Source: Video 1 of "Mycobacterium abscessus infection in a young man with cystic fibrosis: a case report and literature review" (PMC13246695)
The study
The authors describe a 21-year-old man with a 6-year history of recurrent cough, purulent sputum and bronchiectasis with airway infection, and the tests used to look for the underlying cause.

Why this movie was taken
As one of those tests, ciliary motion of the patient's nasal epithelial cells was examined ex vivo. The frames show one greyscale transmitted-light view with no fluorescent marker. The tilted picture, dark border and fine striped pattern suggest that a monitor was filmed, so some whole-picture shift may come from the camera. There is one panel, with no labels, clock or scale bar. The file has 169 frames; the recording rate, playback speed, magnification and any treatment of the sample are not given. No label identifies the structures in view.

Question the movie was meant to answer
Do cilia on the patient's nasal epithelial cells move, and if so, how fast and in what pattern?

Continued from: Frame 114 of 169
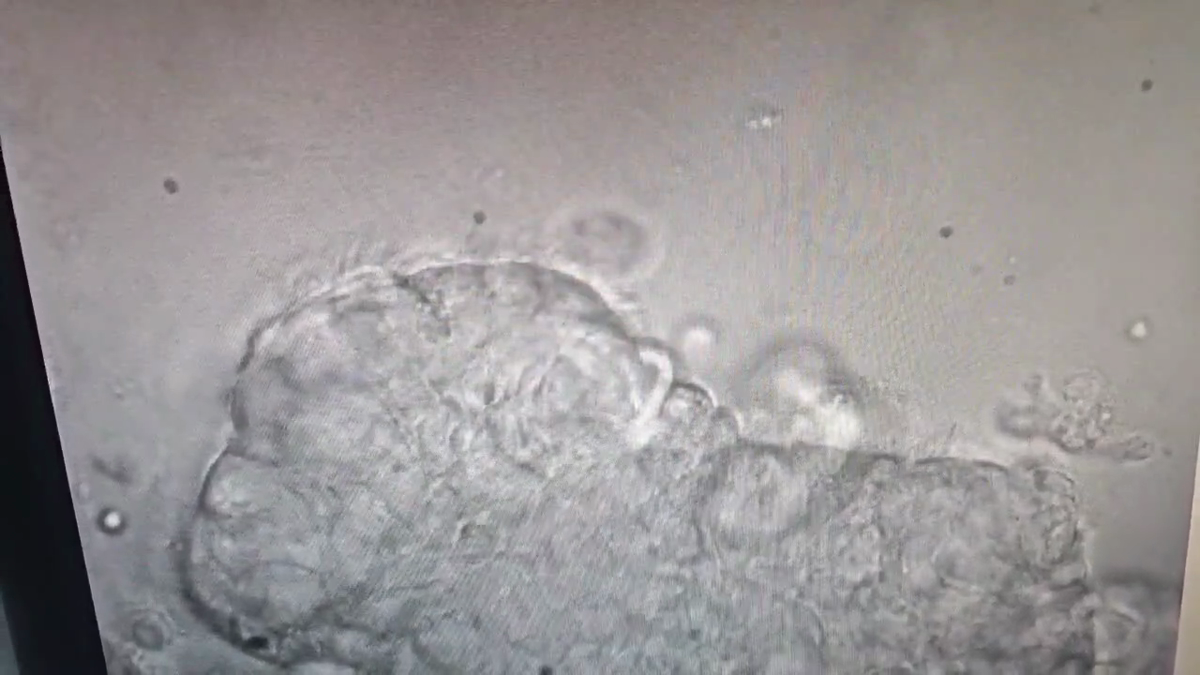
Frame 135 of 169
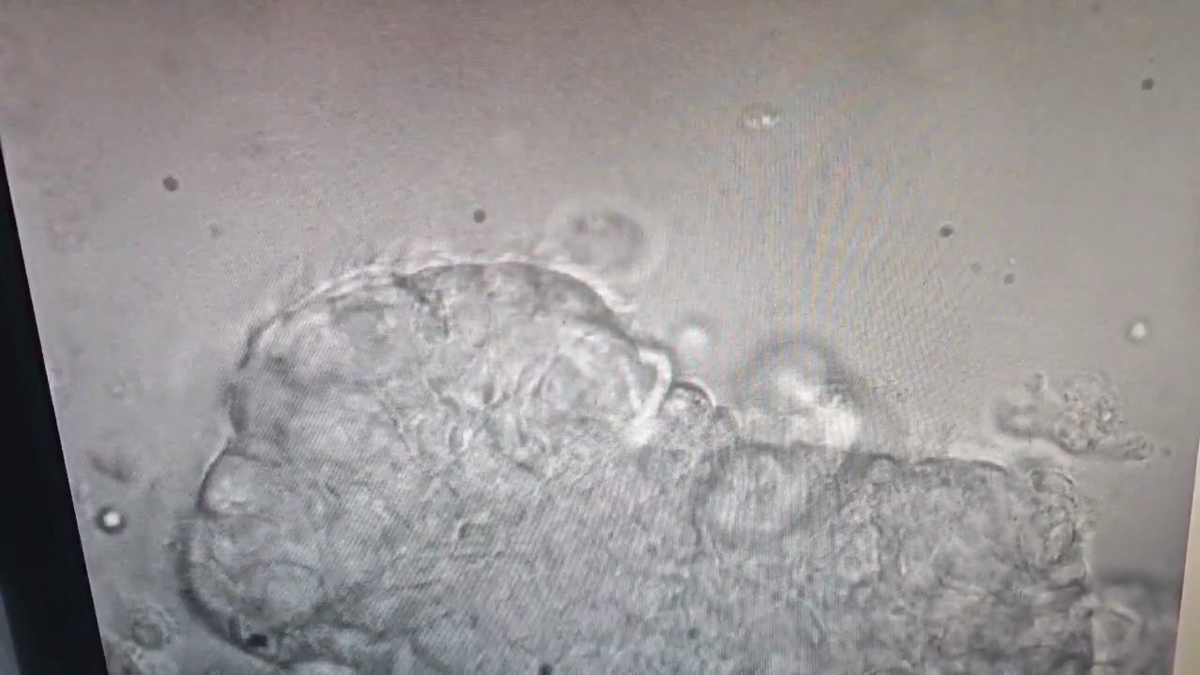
The pale body completes a circuit above the crest. It lifts away from the surface beside the large loose cell, turns, and heads back toward the shoulder side, close to where it passed about 100 frames earlier. Fluid is therefore circulating in a lasting eddy, which needs a continuing drive; the neighbouring cilia are the best candidate. The dark particle, now easier to see, comes down steadily toward the shoulder fringe while the fixed speck beside it keeps its place, so it is moving and not merely coming into focus. On the other side the small round body creeps slightly nearer the flank.

The shoulder cilia go from fine, separate strands to a softer, paler fringe, and short strands on the flank beneath the loose cell become clearer midway. Such rearrangement again far exceeds any change in the cells beneath, so movement continues, but no repeat of one particular posture defines a beat cycle. Fast beating would be undersampled.

A closed eddy beside a small detached strip shows pumping; it does not show how well mucus would be cleared in the nose. The cells remain rounded and joined, without visible blebbing.

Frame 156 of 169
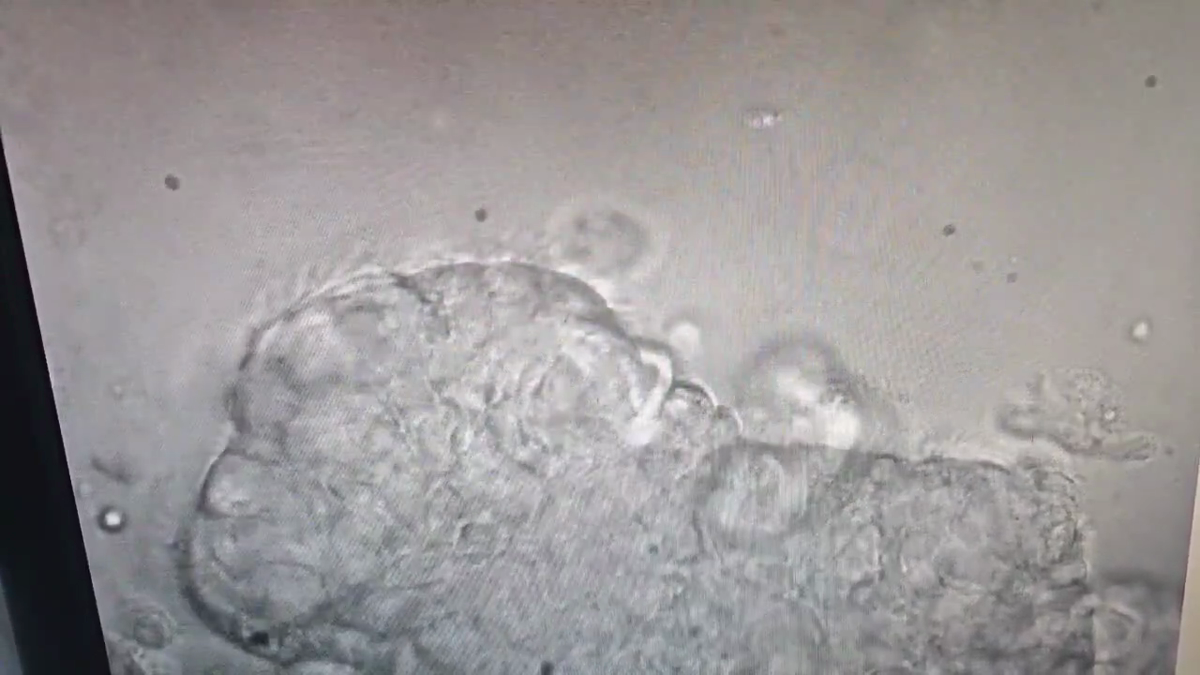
The fluid at the shoulder carries the dark particle, perhaps mucus or cell debris, down to the ciliary fringe and then along it. The particle approaches until about two thirds of the way through the interval, then turns beside the cilia tips and starts toward the crest, while the nearby fixed speck does not move. This is the same surface direction in which the pale body crossed the crest earlier, so the cilia here probably push with a consistent overall direction; settling alone would not turn a particle along the surface. Higher up, the pale body moves back toward the shoulder side on its second lap. On the other side of the dome, the small round body edges toward the flank again.

The shoulder cilia appear as upright strands early, then as a paler, softer fringe, and their arrangement changes as strongly as at any time so far. Individual strokes and any travelling wave remain beyond this sampling, so normal beating cannot be told from stiff or dyskinetic beating. The flank patch stays attached, and the epithelium remains intact.

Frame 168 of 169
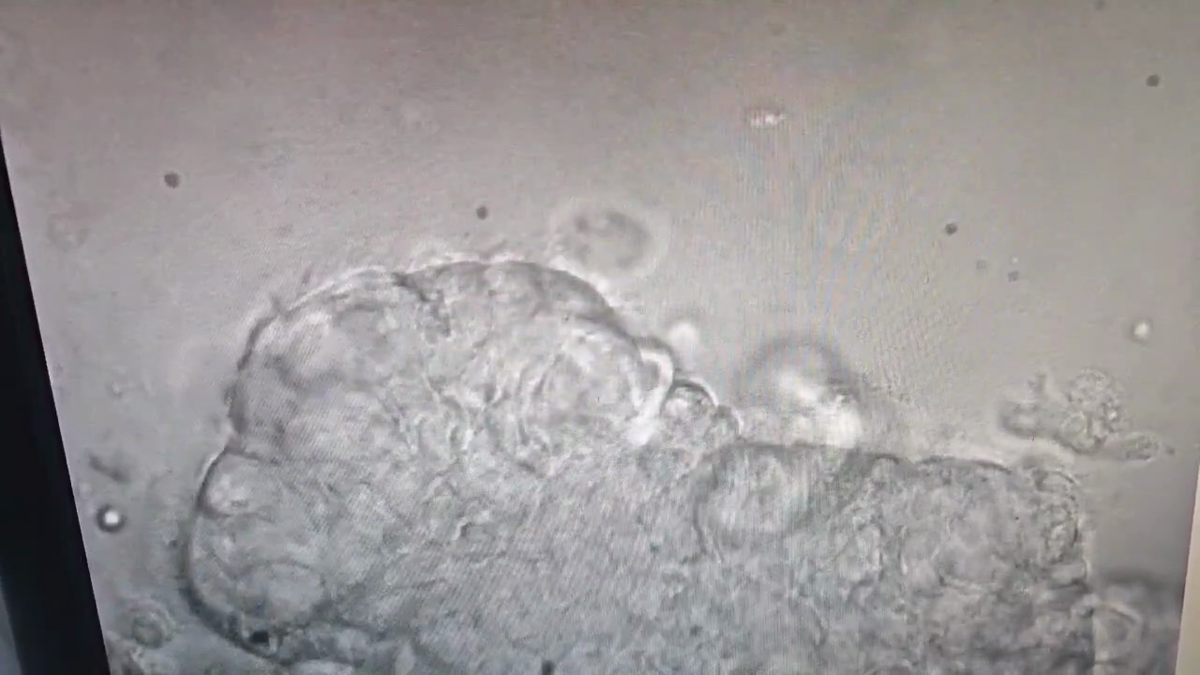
The shoulder cilia are still moving at the end. Long, pale strands lean away from the crest at first, collapse into a low, soft fringe midway, then short, dark, separate strands project from the same stretch of margin, while the large loose cell and the cell borders hardly change. Dynein-driven bending is the best explanation, and it has continued in every longer interval.

The fluid beside them moves too. A dark particle, probably the one that reached the fringe before, rises along the shoulder toward the crest and a little away from the cilia tips, although it is faint midway. The pale body above continues its second lap toward the shoulder side. Together they trace the two sides of one eddy: along the surface from shoulder to crest, and back higher up. The small round body on the far side and the bright particle off the flank stay put.

The epithelium remains intact. The movie thus supports motile cilia with enough common direction to circulate nearby fluid, but it gives no beat rate, stroke shape or diagnosis.

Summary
In healthy airway epithelium, dynein bends each motile cilium through power and recovery strokes, and slightly out-of-step neighbours sweep mucus along the surface. Here a strip of probably nasal epithelium kept its joined, rounded cells from frame 1 to 168, with a hair-like fringe of probable cilia on the dome's shoulder, crest and far slope and on the shelf.

The fringe moved throughout. On the shoulder its strands were hardly recognisable after about six frames, while the cell texture just beneath stayed almost unchanged. The crest and slope changed too, and the shelf less strongly.

The nearby fluid circulated. A pale body above the crest made about one and a half turns: away from the surface, back toward the shoulder (frames 26–54), down (56–90), quickly along the crest toward the large loose cell (98–114), then round again. A dark particle sank to the shoulder fringe by about frame 150 and then moved along it toward the crest. On the other slope a small round body approached the flank until about frame 46, moved away by 77, then slowly returned, turning in the opposite sense.

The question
Do the cilia move? Yes, very probably. The fringe rearranges far more than the tissue or background, and fluid beside it circulates. Passive flexing in so slow a stream, focus or video smoothing explains this poorly, though convection was not excluded by a control.

How fast? Not answered. The recording and playback rates are unknown, and fine detail is redrawn only about every fourth frame, so strokes are undersampled and no frequency can be read.

In what pattern? Only partly. Along the shoulder and crest the overall push runs from shoulder toward crest, so the cilia there are not wholly without direction. Stroke shape, amplitude and waves cannot be seen. The movie argues against complete immotility but does not exclude primary ciliary dyskinesia, in which cilia can range from almost static to hyperkinetic [PMC7690114]; nor does it establish it.

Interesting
1. The pale body's closed eddy is fastest beside the crest, as expected if cilia drive it. Confidence is high for the circulation and moderate for the cause. Tracking micro-beads near nasal cilia can quantify such flow [PMC5510807]; repeating it after stopping the cilia would separate ciliary pumping from convection.

2. The slopes on either side of the crest seem to have eddies turning in opposite senses. Cilia on the two sides may push toward the crest, or the return flow may simply divide around the dome. Confidence is moderate for the opposite turning, which on one side rests on a single round body, and low for the cause. Beads at known depth around the whole strip would test it.

3. A blurred patch stays attached at the notch between two flank cells throughout, bulging, thinning and once looking brush-like (frames 1–168). A ciliary tuft is more likely than retained mucus. Confidence is high for attachment, low to moderate for identity. Mucin and acetylated-tubulin staining, with repeat high-speed imaging after gentle washing, would test this.

